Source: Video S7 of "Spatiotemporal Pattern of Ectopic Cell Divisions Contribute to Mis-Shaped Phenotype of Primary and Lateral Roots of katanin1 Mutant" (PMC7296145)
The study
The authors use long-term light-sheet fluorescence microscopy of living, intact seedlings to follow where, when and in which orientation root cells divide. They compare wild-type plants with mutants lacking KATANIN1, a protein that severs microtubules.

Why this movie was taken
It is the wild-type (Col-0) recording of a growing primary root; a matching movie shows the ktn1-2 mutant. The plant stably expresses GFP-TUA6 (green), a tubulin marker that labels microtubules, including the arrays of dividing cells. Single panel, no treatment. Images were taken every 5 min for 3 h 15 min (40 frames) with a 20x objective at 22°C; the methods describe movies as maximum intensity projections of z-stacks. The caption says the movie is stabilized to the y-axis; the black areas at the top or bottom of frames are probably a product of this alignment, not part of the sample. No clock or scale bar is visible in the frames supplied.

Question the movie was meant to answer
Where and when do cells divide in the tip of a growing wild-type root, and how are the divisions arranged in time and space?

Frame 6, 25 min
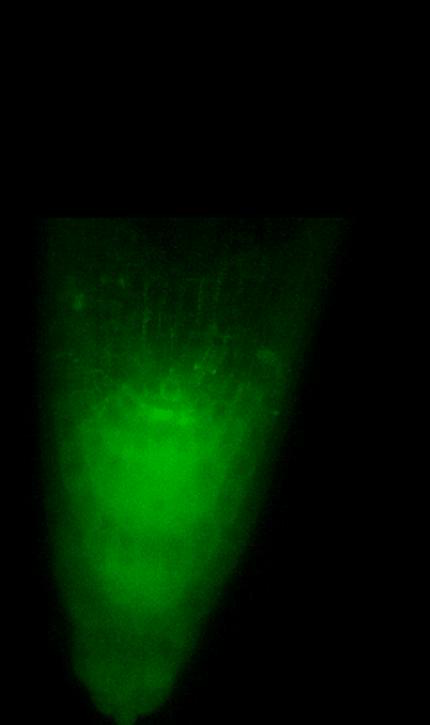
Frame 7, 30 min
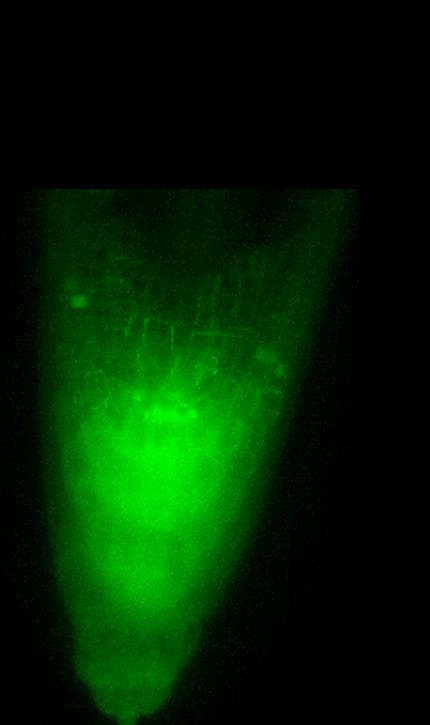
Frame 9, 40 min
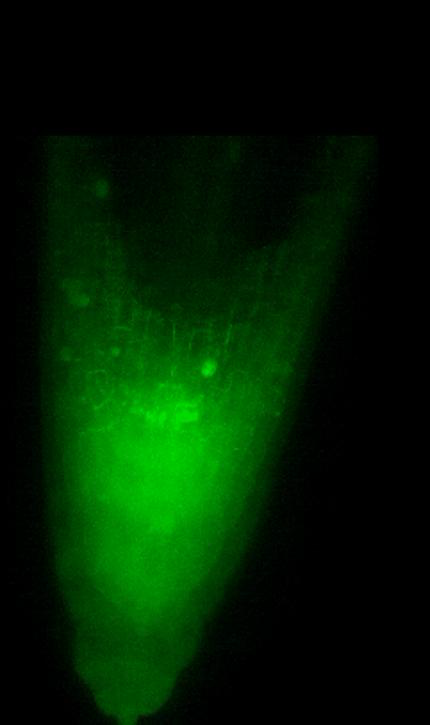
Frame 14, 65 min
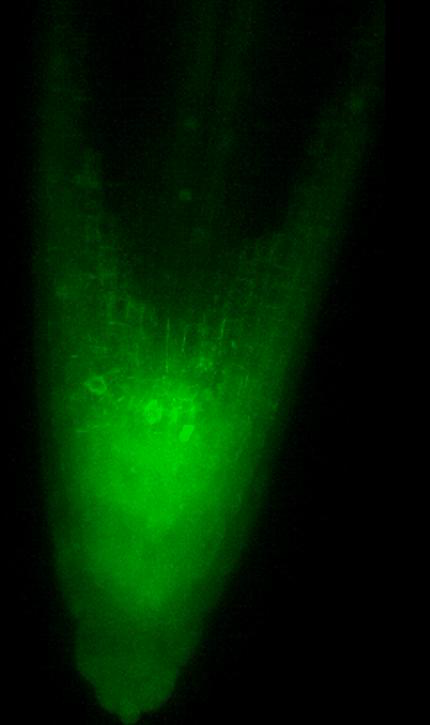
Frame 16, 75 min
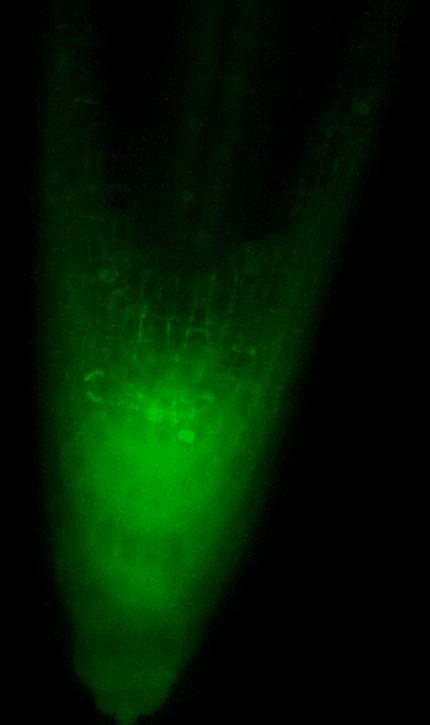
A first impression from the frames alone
Tilted mitotic arrays are followed by nearly transverse plates. In two cells the compact tubulin body is clearly oblique to the root axis (35 min; 65-70 min). The following block and paired spots lie close to transverse, at 50-60 min in the first cell and 75-80 min in the second, although the second pair tilts slightly again by 85-90 min. If these bodies are spindles, wild-type cells tolerate a tilted spindle and then correct the division plane, either by rotating the spindle before anaphase or by guiding the phragmoplast back to the cortical division site. Both routes are known in plant cells. Finding which one acts here, and whether it fails without KATANIN1, bears directly on the wild-type versus ktn1-2 comparison. The notes describe the shapes but do not treat the tilt as something corrected.

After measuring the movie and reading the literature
Tilted root spindles give nearly transverse division plates
In two of four dividing cells measured in one normal Arabidopsis root tip, the spindle leaned about 20 to 35 degrees off the root axis in the flat image, yet the later cell plate lay only a few degrees from crosswise.

What could not be tested comes first: there are no 3D angles, no division-site marker and no cell outline for these cells, and frames are 5 min apart. Whether a cortical site corrected the plate is therefore inferred. What can be tested is whether a tilted spindle is followed by a straighter plate in the image.

It is, in 2 of 4 wild-type cells measured, both picked beforehand for showing it. In cell A a compact tubulin body leans right by 29, 28 and 26 degrees at 35, 40 and 45 min; in cell B by 33 and 43 degrees at 65 and 70 min (shapes). The root midline leans about 7 degrees and the walls near A about 6, so the offsets are about 20 degrees in A and 26-36 in B. Five minutes later each body is a block lying across the cell, then a pair of separating spots, as expected of a phragmoplast ring seen edge-on. Pair normals are about 12 degrees in A and 7-16 in B, within 0-9 degrees of perpendicular to the root axis. Synthetic ellipses were recovered, bodies are not saturated and no frames repeat.

The first block still leans as the spindle did, +21 in A and +20 in B. This suggests that straightening runs on into cytokinesis, but the steps are small: the ranges in A only just separate, B's block range touches its earlier spindle range, and the pairs have no noise interval. In B most of the change falls in one gap.

Other results go against a general rule. Cell C goes from 15 to 21 degrees, with no straightening at the first block, and cell D's plate could not be measured. In ktn1-2, 1 of 3 cells swings, from 20 to about -3 degrees. Single sections of Video S1 contain oblique bodies, which weakens but does not remove the projection rival.

The source paper does not report this. It describes Col-0 spindles as parallel to the root axis and uses this movie for timing and position. The behaviour is known: the nearest paper opened, PMC5443160, shows ktn1-2 spindles rotating and the young phragmoplast turning back, and a cambium paper quotes 0-30 degrees for wild-type root tip spindles. What remains new is a live sequence in two wild-type root tip cells.

Verdict: a real observation, a plausible but untested correction, and a small new example of known behaviour.

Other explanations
1) Projection: apparent angles depend on out-of-plane tilt, and a ring seen obliquely gives a line between spots that need not be the plate, about 0.2. For: only projections are available. Against: spindle and plate are measured in the same view, and oblique bodies occur in single sections of Video S1, though these are not the same divisions. Not excluded.
2) Local cell axis is itself oblique, so nothing is corrected, about 0.1. For: the right flank leans 13-20 deg, cells C and D have spindles near +15, and cell B's own walls were not measured. Against: walls above cell A lean only about 6 deg; pairs settle near perpendicular to the midline.
3) Measurement noise or overlapping arrays, about 0.05. For: small steps with adjoining ranges. Against: synthetic recovery; a single object at every threshold at 35-50 and 65-75 min.
4) Drift or growth shear during the stack: not measured; it would have to affect spindle and plate of one cell differently.

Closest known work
Nearest: PMC5443160 (Komis 2017; passages opened). Same: GFP-TUA6; in ktn1-2 the spindle rotates off the preprophase-band plane and the young phragmoplast rotates back. Differs: cotyledon/petiole epidermis, where Col-0 spindles are said to stay aligned.
PMC13539979 (cambium, 2026; passages opened). Same: wild-type spindle angles vary 0-90 deg while division planes are uniform and depend on POK proteins. Differs: cambium, immunolabelled cells. It quotes Schaefer et al. 2017 for wild-type root tip spindles within 0-30 deg; Schaefer was not opened. 
PMC9614452 (passages opened): division-site proteins, background. PMC10291019 and PMC11234383: search listing only.
Left as new: only live, same-cell sequences from a Col-0 root tip, 2 cells, in projection.

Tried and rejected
Automatic detection of compact bodies in Videos S7 and S8 found many round or overlapping bodies, too ambiguous for a spindle-versus-plate scatter; no population statistic is claimed. Checks gave an error or no output and were rerun in simpler form. Second moments fail for near-round blocks: cell D (plate 12 [-81,72] and 6 [-59,41]) and much of the ktn1-2 set cannot be used. Cell C (15 to 21 deg) is a counter-example to straightening at the first block; it was not followed further. The idea that the plate simply keeps the spindle tilt is not rejected for the first block of A, and is rejected only for the later pairs, which have no noise interval. No Col-0 versus ktn1-2 comparison is claimed.

